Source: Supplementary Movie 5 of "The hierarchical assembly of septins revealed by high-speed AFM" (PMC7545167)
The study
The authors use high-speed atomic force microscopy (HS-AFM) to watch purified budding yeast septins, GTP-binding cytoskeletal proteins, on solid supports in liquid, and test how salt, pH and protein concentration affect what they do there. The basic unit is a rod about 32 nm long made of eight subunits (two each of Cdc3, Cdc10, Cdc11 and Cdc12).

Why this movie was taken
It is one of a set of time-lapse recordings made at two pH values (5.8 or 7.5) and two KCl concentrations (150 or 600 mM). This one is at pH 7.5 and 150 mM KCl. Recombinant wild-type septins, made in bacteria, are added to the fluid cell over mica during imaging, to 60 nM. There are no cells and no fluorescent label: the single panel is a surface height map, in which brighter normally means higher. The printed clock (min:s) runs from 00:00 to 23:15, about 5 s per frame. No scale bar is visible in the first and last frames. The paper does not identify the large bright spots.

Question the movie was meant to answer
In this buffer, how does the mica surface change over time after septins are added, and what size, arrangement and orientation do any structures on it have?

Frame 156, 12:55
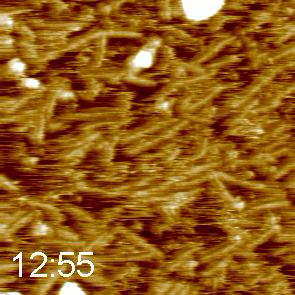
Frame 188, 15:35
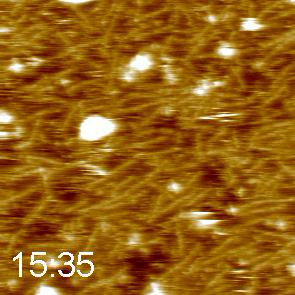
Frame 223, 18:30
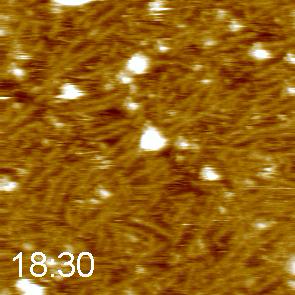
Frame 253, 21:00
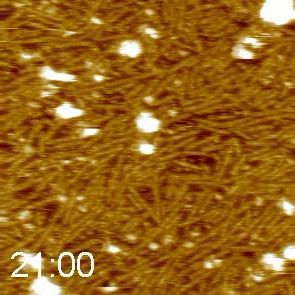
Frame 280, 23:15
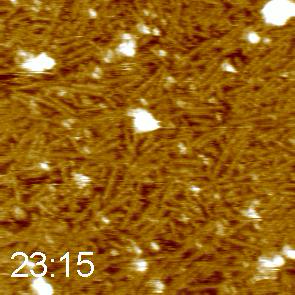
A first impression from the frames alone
A misaligned V and a separate pocket last for minutes, then disappear almost together. The V with wedge-shaped gaps stays from about 19:25 to 22:10 and is lost by 22:20. The pocket is present from 19:20 to about 22:00 and is largely closed by 22:20. Strands then change faster than around 21:00. The V resembles an orientational defect in a two-dimensional layer of rods, and the near-simultaneous loss suggests a jammed layer that relaxes by linked slips. The defect and slip readings are inference; two coincident events could be chance or one tip disturbance.

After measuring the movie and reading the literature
Septin V and pocket vanish as layer reshuffles
In a crowded layer of septin rods, a V-shaped misfit and a nearby bare pocket last for minutes and fade about 20 seconds apart while most of the imaged area starts rearranging faster; no sliding linking them was detected, and the cause is unknown.

What could not be shown comes first: the cause of the change cannot be tested because tip force is not recorded, slips faster than 5 s are invisible, and there is one event in one movie.

When yeast septins cover mica at neutral pH and low salt, they form a dense layer of short rods pointing many ways. The first reader picked out a V of misaligned rods and a bare pocket about 95 nm away, lasting minutes and lost together.

Both are real. After drift correction they are visible from about frame 234-235 to 265-267, although the V is remodelled on the way. The pocket's dark area halves between frames 265 and 266; the V is recognisable to 267 and gone by 271. Exact loss times shift with the reference chosen, and the pocket had shrunk and recovered earlier. The V's gaps stay as dark at the end as before, so only its shape is lost, not its free space.

The defect reading is not supported. Orientation maps that recover two artificial defects show no isolated half-integer charge at the V in any of six time blocks.

The linked-slip reading is not supported. While the pocket shrinks the V arm stays within 2 pixels, and no sustained shift crosses the space between. A planted 3-pixel slip was recovered, but with the unmasked matcher on earlier, better frames, so power after frame 267 is lower. An apparent slip beside the pocket was not sustained after a moving bright particle was masked. A coherent shift right of the V did appear, but after both losses and beside a bright particle; it stays open.

A better account is that turnover rises over most of the imaged area. Outside both sites, the pattern-memory ratio falls from about 0.7 to 0.5. In 20 non-overlapping tiles, those losing over 40% of their pattern in 6-8 frames go from 7 to 19. I first took 67% of windows failing at frames 268-271 as a synchronous event. That was partly produced by a shared reference: other references give 3/20 to 10/18 tiles. Faster turnover survives this check; synchrony does not. The pocket's slight lead also leaves room for a local cause, such as the particle that moved about 5 pixels.

Imaging measures show no step, which weakens but does not exclude tip influence. The comparison movie with an aligned layer keeps its pattern; the mutant movies are too short. The paper reports the disorder and crowding and shows the layer in Fig. 2b, with fits in Fig. 3, but does not follow local misfits. Trapped disordered rod layers on mica are known. I rate this low.

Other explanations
(1) Jammed layer relaxing by linked slips: about 7%. For: close in time; rods in a dense layer must interact; item (c) of the best explanation. Against: no sustained displacement between the sites during 264-267, and turnover rises over most of the field. Power is limited: the planted 3 px slip (6 of 8 windows matched, all read 2-3 px) was tested with the unmasked matcher on good frames before the speed-up, not with the masked tracker after it; matching degrades after 266-268.
(2) Tip force or scan change as cause of the faster turnover (overlaps the best explanation): about 35%. For: most of the field is affected; the authors report dissociation during scanning for the Cdc11 mutant. Against: no step in contrast, correlation width, row jumps, bright area or large-particle width at 265-272. Force is not recorded, so this cannot be settled.
(3) Pocket partly filled by the neighbouring particle or landing rods: about 30% for the pocket alone. For: particle x 181.9 to 187.0 from frame 265 to 267.
(4) Two independent losses falling close by chance, without the shared rise mattering: about 15%.
(5) True half-integer defect at the V: about 3%.

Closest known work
PMC7545167 (opened; source): nearest. Same movie, disorder and crowding reported. Left over: lifetimes of one V and one pocket, and faster turnover after about 22:10.
PMC12987978 (opened, selected passages): HS-AFM of designed protein nanorods on mica trapped in a high-density disordered phase at low mobility. Same kind of state, different protein; no paired defect loss in the passages read.
PMC6345803 (opened, selected passages): yeast septin filaments on flat membranes, orientation seemingly set by surface defects; static SEM.
PMC9894751 (not opened; abstract opening): half-integer defects in an actin nematic.
PMC5572473 (not opened; abstract opening): cooperative rearrangement releasing free volume in a colloidal glass; nearest analogue to the proposed reading, not septins.

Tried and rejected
Field-wide synchrony at frames 268-271: narrowed, because loss times move with the reference. Per-tile changepoints: broad, 44 of 129 at 268-271. Strong tile pairs 55-90 px apart: 39% within 3 frames; overlapping window pairs 51%, inflated by the shared reference. Winding-number map: controls recovered, no isolated charge at the V. Block matching: scattered shifts, also 9 of 24 windows in the zone at 254-261, well before the loss. Unmasked 4-5 px slip beside the pocket: the particle moved, and the slip was not sustained after masking. Imaging proxies: no step. Frame 252 was misregistered and dropped.

